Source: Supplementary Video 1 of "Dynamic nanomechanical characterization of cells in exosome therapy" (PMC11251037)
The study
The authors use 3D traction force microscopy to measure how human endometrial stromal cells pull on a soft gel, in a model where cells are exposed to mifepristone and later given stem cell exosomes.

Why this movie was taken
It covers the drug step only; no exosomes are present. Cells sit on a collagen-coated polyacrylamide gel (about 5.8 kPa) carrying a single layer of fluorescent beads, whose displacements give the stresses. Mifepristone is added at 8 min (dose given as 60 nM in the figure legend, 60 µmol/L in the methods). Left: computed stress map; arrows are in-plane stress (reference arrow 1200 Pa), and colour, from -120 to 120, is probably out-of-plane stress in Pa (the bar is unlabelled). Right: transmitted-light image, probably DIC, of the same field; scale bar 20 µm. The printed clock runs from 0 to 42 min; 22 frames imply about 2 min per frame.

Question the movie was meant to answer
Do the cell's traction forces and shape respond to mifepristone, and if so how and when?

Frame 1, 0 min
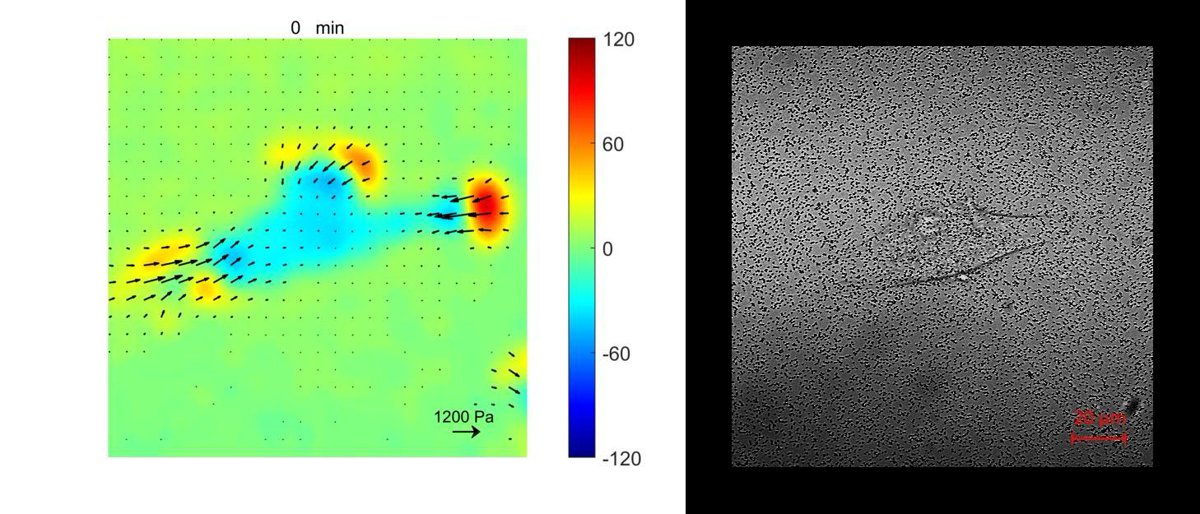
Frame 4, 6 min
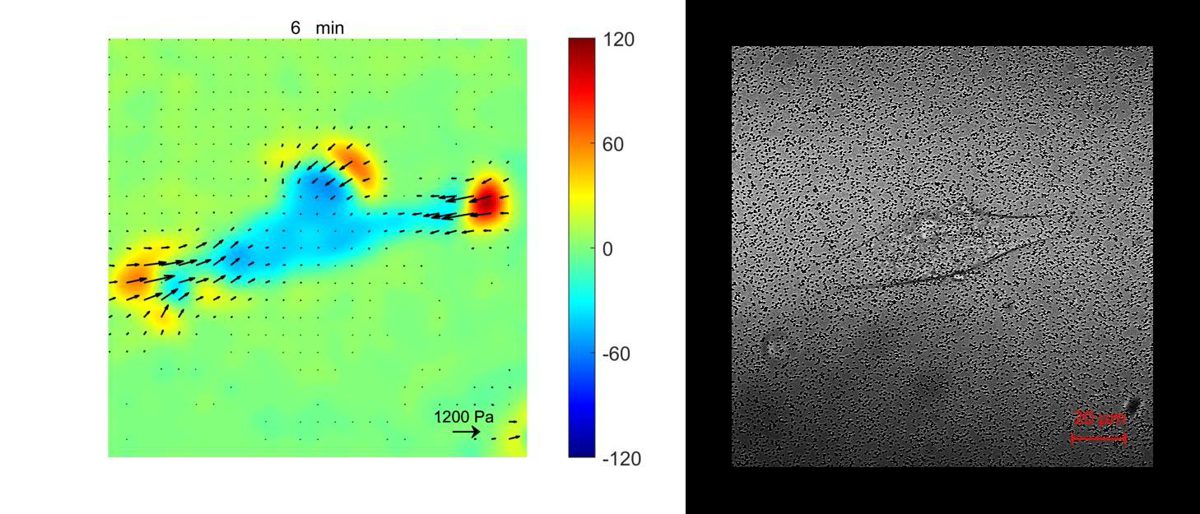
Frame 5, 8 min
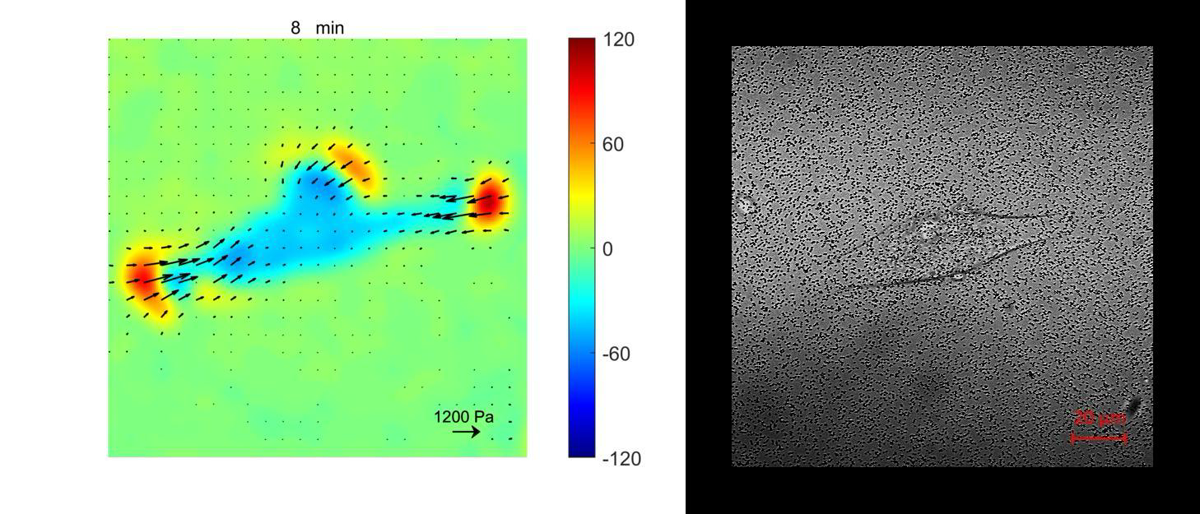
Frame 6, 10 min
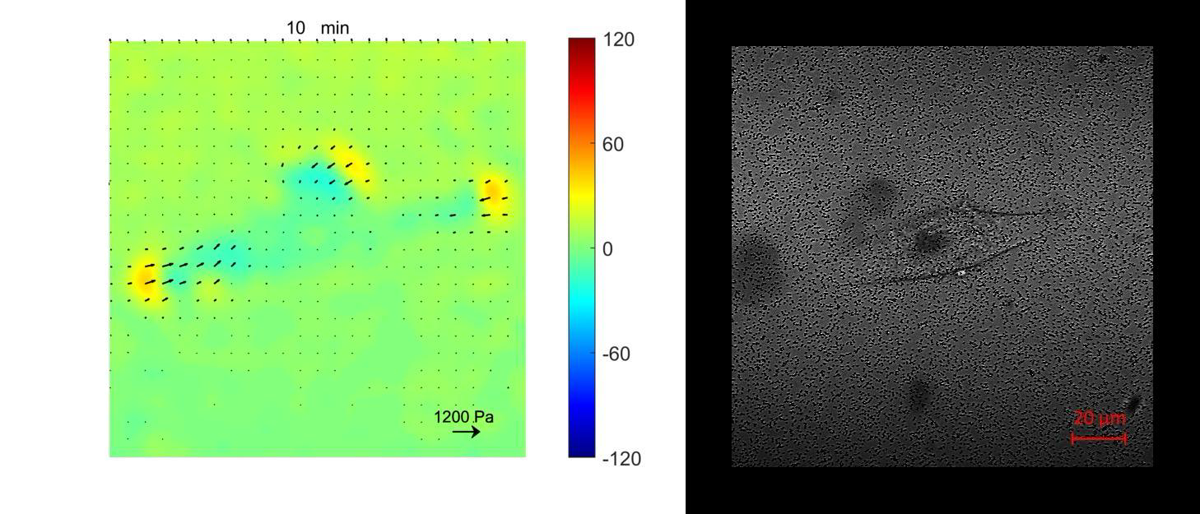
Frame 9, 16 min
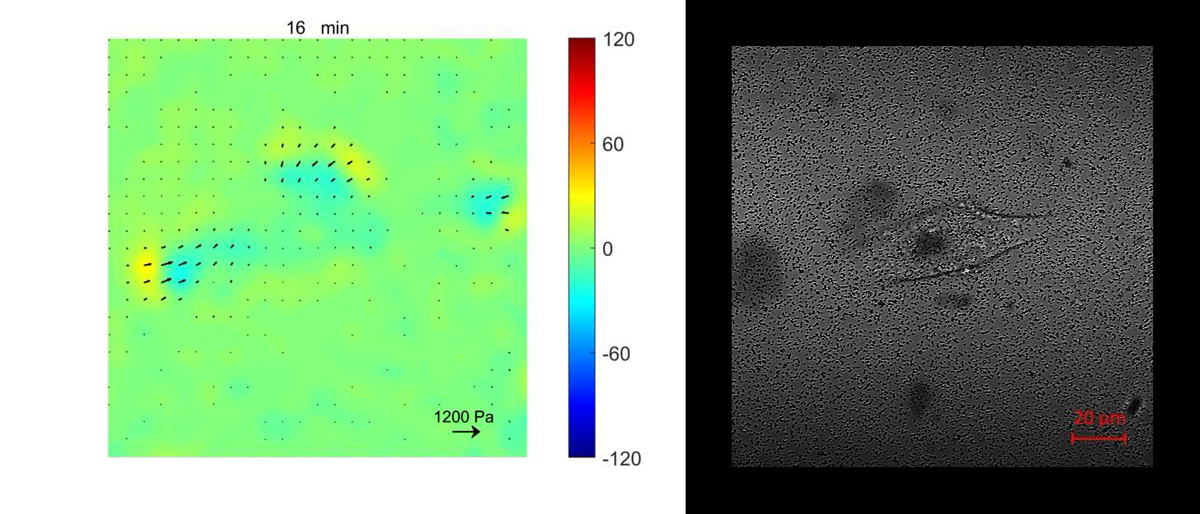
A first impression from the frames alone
The cell loses more than half its traction in one 2 min interval while keeping its pulling sites. Seen: between 8 and 10 min lift at both ends falls to about 40 Pa, in-plane arrows shrink at the same sites, and gel beads recoil outward by up to about 1 µm. The cell does not round. Known: mifepristone's receptor-driven transcription is normally slower than this. Inference: myosin activity fell through a fast route (non-genomic receptor signalling, calcium or RhoA change, solvent or flow response) while adhesions survived. The lack of rebound for 34 min is hard to fit to a brief jolt alone. Illumination changes in the same interval, so addition clearly disturbed the setup and the cause is open.

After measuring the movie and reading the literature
Cell's grip drops within two minutes of treatment
In the one cell filmed, pull on the gel fell by more than half in the two minutes spanning drug addition, but the paper already plots this drop, and no mock addition shows whether the drug, a medium change or handling caused it.

The test that would name the cause, a vehicle or mock addition, is absent from the movie and from the parts of the paper I read, so what follows establishes a drop, in 1 of 1 filmed cells, not a mechanism.

The movie asks whether an endometrial stromal cell changes its pull when mifepristone is added at 8 min. Between the 8 and 10 min frames the cell's lift map falls by 58% (RMS 20.9 to 8.7). The 10 min pattern is the 8 min pattern scaled to about 0.3 (correlation 0.89), and arrow ink falls at all three pulling sites. Bead tracking in the transmitted-light panel, independent of the stress calculation, shows gel springing outward by up to 3.5 px (about 1.4 um) at the left end and about 1.8 px at the upper arm, while cell-free gel stays within 0.1 px.

Some measurements go the other way. Matching was poorer in that interval and failed at the right tip (correlation 0.16). The right site is kept only until about 12 min. The left end was already changing before addition and recovers slightly, to 39% of its 8 min level by 42 min. Adhesions are not imaged, so their survival is inferred.

The same interval contains a 35% fall in brightness and an abrupt change in out-of-focus shadows, which later drift together over a still gel. I infer that lid or condenser moved. A jolt alone fits poorly: after stretch, traction recovered to 60% of baseline within 5 min. Loss of serum is a stronger rival: the group's earlier protocol gives mifepristone in serum-free medium, and this paper describes replacing the medium without naming serum, though for the 48 h model. The dose differs a thousandfold between legend and Methods. Progesterone receptors can act on Rho within minutes, but in endometrial stromal cells progesterone plus mifepristone left actin without substantial change. I found no paper showing mifepristone relaxing cells in minutes.

Two other movies start after exosome addition and cannot test this.

The paper already states and plots the finding: 400 to about 150 Pa within 6 min, then stable, n = 4. This cell looks faster than the average, which is about 15% down at 10 min, but my map measure and the plotted force are different quantities. The result is real, already reported, and open as to cause. A serum-matched vehicle addition sampled every few seconds would decide it.

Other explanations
1. Serum removal or medium change (about 30%). For: the group's earlier protocol gives 60 umol/L mifepristone in medium without FBS (PMC7204211), and this paper's Methods say media were 'replaced with DMEM/F12 medium supplemented with 60 umol/L mifepristone' without naming serum. That serum loss lowers Rho-driven tension in minutes is background knowledge plus inference; my search found no direct test. Against: these passages describe the 48 h injury model, not the on-stage addition.
2. Mechanical or thermal jolt (about 13%). For: brightness and shadow jump suggest hardware was moved (inference); a brief stretch cuts traction 70% (PMC2917357). Against: there, recovery reached 60% of baseline in 5 min; here there is none on that scale.
3. Solvent, osmotic or pH shift (about 12%). Not excluded; the paper's osmotic and cold-PBS controls scored rounding in injured cells, not traction.
4. Measurement artefact from refocus or re-registration (about 3%). Against: local outward recoil with still background. For: focus and illumination did change, match quality dropped, and a refocus could bias the out-of-plane colour.
5. Spontaneous change unrelated to addition (about 2%). The left end was unsteady before, but all three sites drop together and Fig. 3a averages 4 cells.
Adhesion loss may contribute at the right end after 12 min but not to the first step, where the pattern is kept (r=0.89).

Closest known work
Nearest: PMC11251037, the source paper (opened): same drop, same cell, n=4 plot. Left as new: only that this one cell's step is mostly over within one 2 min interval, and the evidence of optical disturbance in it.
PMC2917357 (opened): brief stretch lowers traction 70% at once, recovers to 60% in 5 min. Same: abrupt loss. Differs: mechanical, recovers.
PMC5477492 (opened): ending local Rho activation rapidly relaxes traction; adhesion shape unaffected by Rho activation. Differs: optogenetic, returns to baseline rather than below it.
PMC2464736 (opened): progestins act on actin and RhoA/ROCK in T47-D cells in 2-15 min, blocked by antagonists. Differs: no traction; antagonist alone not seen to relax cells in the passages read.
PMC6036300 (opened): endometrial stromal cells, mifepristone 10 uM for 30 min as blocker; progesterone plus mifepristone without substantial actin change. Differs: fixed actin, no traction.
PMC7204211 (opened): same injury model in serum-free medium, no traction.
PMC11263313 (opened): traction as drug readout with DMSO control at 24 h.
PMC2675060 (abstract only): fluidization by stretch.
The paper's reference 24 (early chemotherapy and traction) was not found and not read.

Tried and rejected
Drift, colour scaling and background change as causes (rejected). First bead tracking failed on a software argument, redone by template matching. Dark blobs from 10 min as settled mifepristone (supplement calls black spots in Supp. Fig. 10 mifepristone): rejected for these four, which drift together relative to the gel. That they are the old shadow set moved by about 150 px is suggestive only: three shifts of -143 to -168 px, chance about 0.1% in a simple uniform model, but direct template matching did not find that shift and found another best match. Not run: vehicle or mock control, re-registration to a cell-free reference (no such image in the movie), faster sampling.

